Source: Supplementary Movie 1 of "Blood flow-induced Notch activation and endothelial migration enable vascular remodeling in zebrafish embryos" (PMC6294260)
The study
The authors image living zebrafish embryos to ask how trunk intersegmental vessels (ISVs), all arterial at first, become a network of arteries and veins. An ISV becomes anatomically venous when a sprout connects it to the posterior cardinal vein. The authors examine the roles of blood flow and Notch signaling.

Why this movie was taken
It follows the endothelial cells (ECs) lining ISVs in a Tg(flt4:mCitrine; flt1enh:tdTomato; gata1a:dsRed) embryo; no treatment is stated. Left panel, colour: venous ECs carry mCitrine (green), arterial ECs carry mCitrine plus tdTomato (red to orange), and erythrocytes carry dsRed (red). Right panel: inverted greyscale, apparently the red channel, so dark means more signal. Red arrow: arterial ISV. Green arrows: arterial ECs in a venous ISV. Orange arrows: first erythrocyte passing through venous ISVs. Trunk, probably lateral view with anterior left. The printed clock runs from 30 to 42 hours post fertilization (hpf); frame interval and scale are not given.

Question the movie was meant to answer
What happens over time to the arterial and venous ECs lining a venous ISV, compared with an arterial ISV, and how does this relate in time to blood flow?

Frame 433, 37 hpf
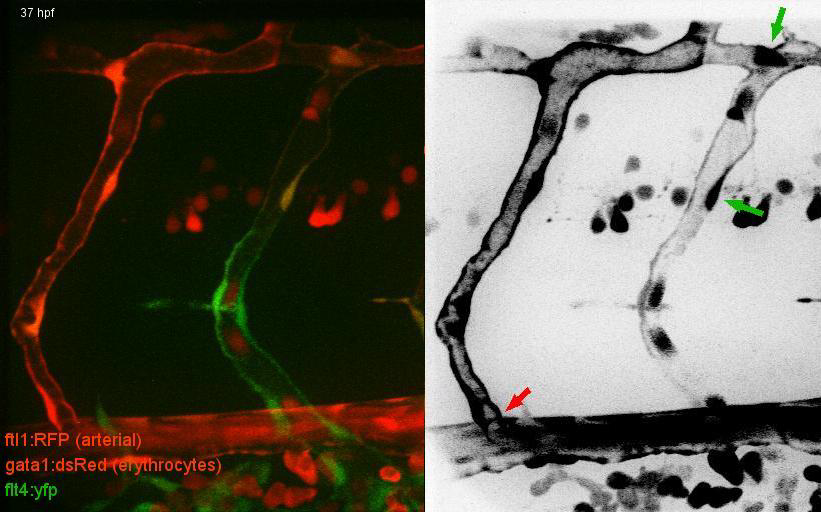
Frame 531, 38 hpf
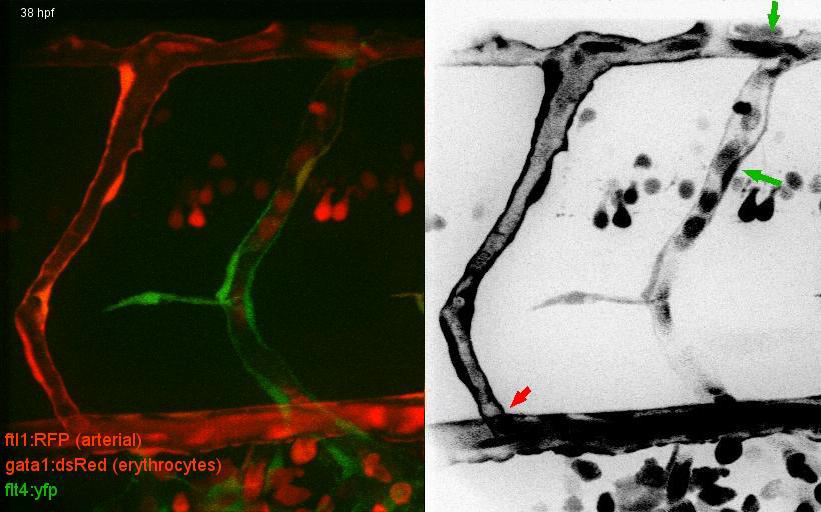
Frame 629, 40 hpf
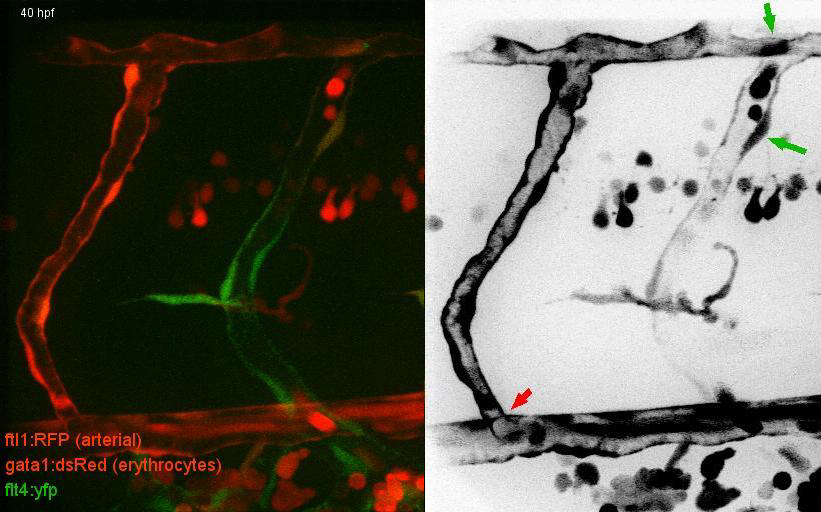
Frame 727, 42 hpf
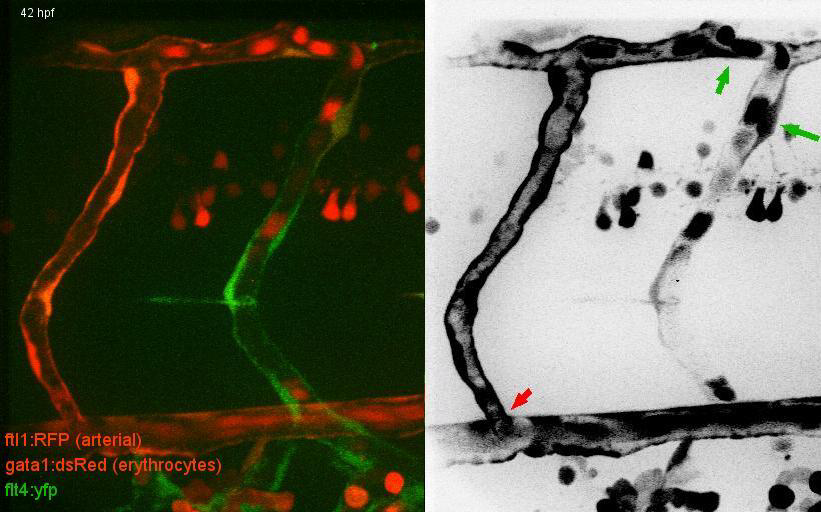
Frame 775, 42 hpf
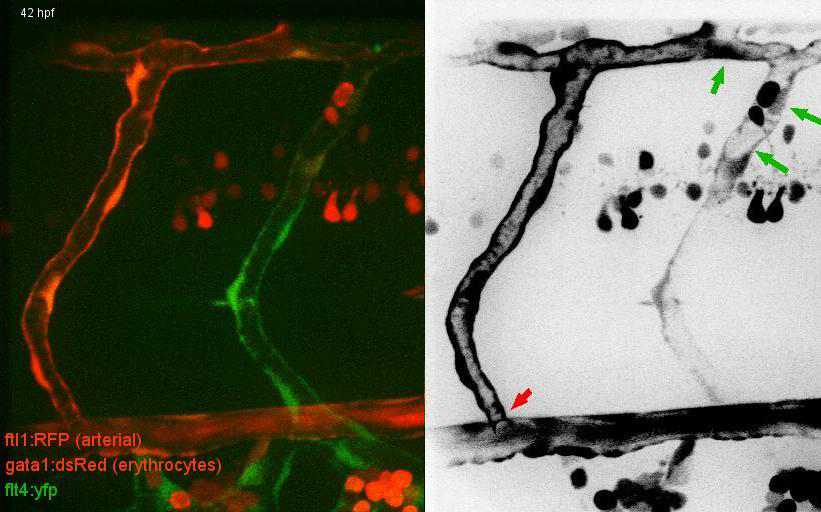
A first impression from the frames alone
The DLAV has a sharp tdTomato boundary, and the departing arterial EC moves toward it and appears to close the gap. Seen: from about 37 hpf the DLAV is strongly tdTomato-positive from the arterial ISV to a point near a dorsal spur, then abruptly pale up to the compact upper EC above the venous ISV. Near 41-42 hpf that EC crosses the pale stretch toward the strongly labelled part and stops near the spur, where labelling then looks nearly continuous. The notes describe the move but not the pale segment or the stopping place. Inference: the ECs may be sorting within the DLAV. The exiting cell may rejoin an arterial domain through homotypic adhesion, a flow-direction boundary or a Notch difference, so the DLAV would be a sorting zone and not a passive sink. Depth differences or overlapping erythrocytes could imitate part of the boundary.

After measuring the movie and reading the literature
Departing artery cell slides to neighbouring cell's edge
In one fish embryo, one vessel-lining cell leaving a new vein slid along the top connecting vessel towards the neighbouring artery and rested beside a brightly labelled stretch; the route is already known, blood flow probably guides it, and nothing here shows that cells sort themselves by type.

The tests that would decide this finding cannot be run here: depth stacks, a junction marker, a clonal label and a flow direction are all missing, and it rests on one cell in one embryo.

When a trunk vessel becomes a vein, its original arterial cells leave through the top into the dorsal connecting vessel (DLAV). The first reader saw a sharp arterial-label edge there, a departing cell moving to it, and a gap that seemed to close, and suggested sorting.

The edge is real. From frame 337 to 603 the arterial side is mostly 2-4 times redder, with the drop at x=274-293 at the foot of the spur. Weak mCitrine hardly changes across it, so the pale stretch is a dimly labelled wall. Early on it was flanked by red on both sides.

The movement is real. The cell body stays near x=345 until frame 659, reaches about 300 by 715, and remains there while a reference cell stays still. A thin process touches the edge before the body moves, so the body slides within territory the cell already occupies. Red then looks nearly continuous, as reported, but it drops again behind the cell: the gap is moved more than closed.

Sorting is not supported, though not excluded. The same cell had lain beside a red posterior stretch and then turned anteriorly at 393-421, and it had paused longer at the vessel mouth. Upstream migration, as the source paper proposes, fits better but is inferred. Erythrocytes occupied the anterior stretch in 52 of 222 frames against 7 of 222 posteriorly, in boxes of unequal width, and at 573-633 none were seen anteriorly although the vein carried them. Both neighbours are marked arterial, so flow alone does not explain the earlier posterior position or the turn.

In Movie 11 one Notch-reporter-positive cell also moves along the DLAV towards an arterial vessel, pauses and creeps on, and a pan-endothelial label shows a steep step too. Direction therefore repeats in 2 of 2 tracked cells; a halt at a label edge was seen in 1 of 2. None of the five other movies carries the arterial reporter.

The paper reports migration into the DLAV; I found no mention of edge or halt. PMC8918813 already shows cells leaving veins for the DLAV and arteries gaining cells from it, so the DLAV was known not to be an end point. What is left is one unexplained halt.

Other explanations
1. Homotypic sorting into an arterial domain: about 0.1. For: 1 of 1 Movie 1 cells rests next to the edge for about 54 min; red becomes nearly continuous. Against: the same cell lay beside a red posterior stretch and left it, although that stretch was itself fading; it paused longer at the ISV mouth. Adhesion was not tested.
2. Notch boundary: about 0.05. Nothing in Movie 1 reports Notch. In Movie 11 one reporter-positive cell moves, pauses and creeps on while d2GFP falls.
3. Depth, contralateral DLAV overlap or erythrocytes making the edge: about 0.1. Against: red and weak green differ, persistence through median filtering, visible pale walls. Focus shifts do change spur visibility; no z-stacks.
4. A different cell becoming visible instead of one cell moving: about 0.07. Against: continuous diagonal in the kymograph at about 657-715. No nuclear tag.
5. Tissue drift: about 0.02. Soma shifts about 47 px while the arterial soma stays.

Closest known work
Nearest, opened by keyword: PMC8918813. Tracked nuclei in the zebrafish trunk show ECs leaving venous ISVs for the DLAV and arterial ISVs gaining cells only from the DLAV after it forms. Same route and direction. Left as new: only the halt of one cell beside a reporter edge, not described in the passages read.
PMC6294260 (source, opened): same migration into the DLAV; edge and halt not described in what I read.
PMC6737902 (opened by keyword): ECs polarise against flow, dorsally in venous ISVs; DLAV forms by fusion of primary ISVs.
PMC6119192 (abstract only): junction-based lamellipodia drive EC rearrangements.
PMC4275597 (abstract only): vein-derived ECs contribute to arteries.

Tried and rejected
Global registration confirmed jumps and drift, so only frames after 333 were measured. The step fit fails after about 701, when it reports the far end of the cell body. Cell-body versus wall R/G was first used as proof that the gap is not closed; withdrawn as decisive because the arterial soma also has low late R/G. The first Movie 11 kymograph lost the DLAV by drift; redone with row tracking. In Movie 11 the left GFP peak jumps between objects and late right maxima hit the search limit, so neither was used. Erythrocyte counts give occupancy, not direction, with unequal boxes.

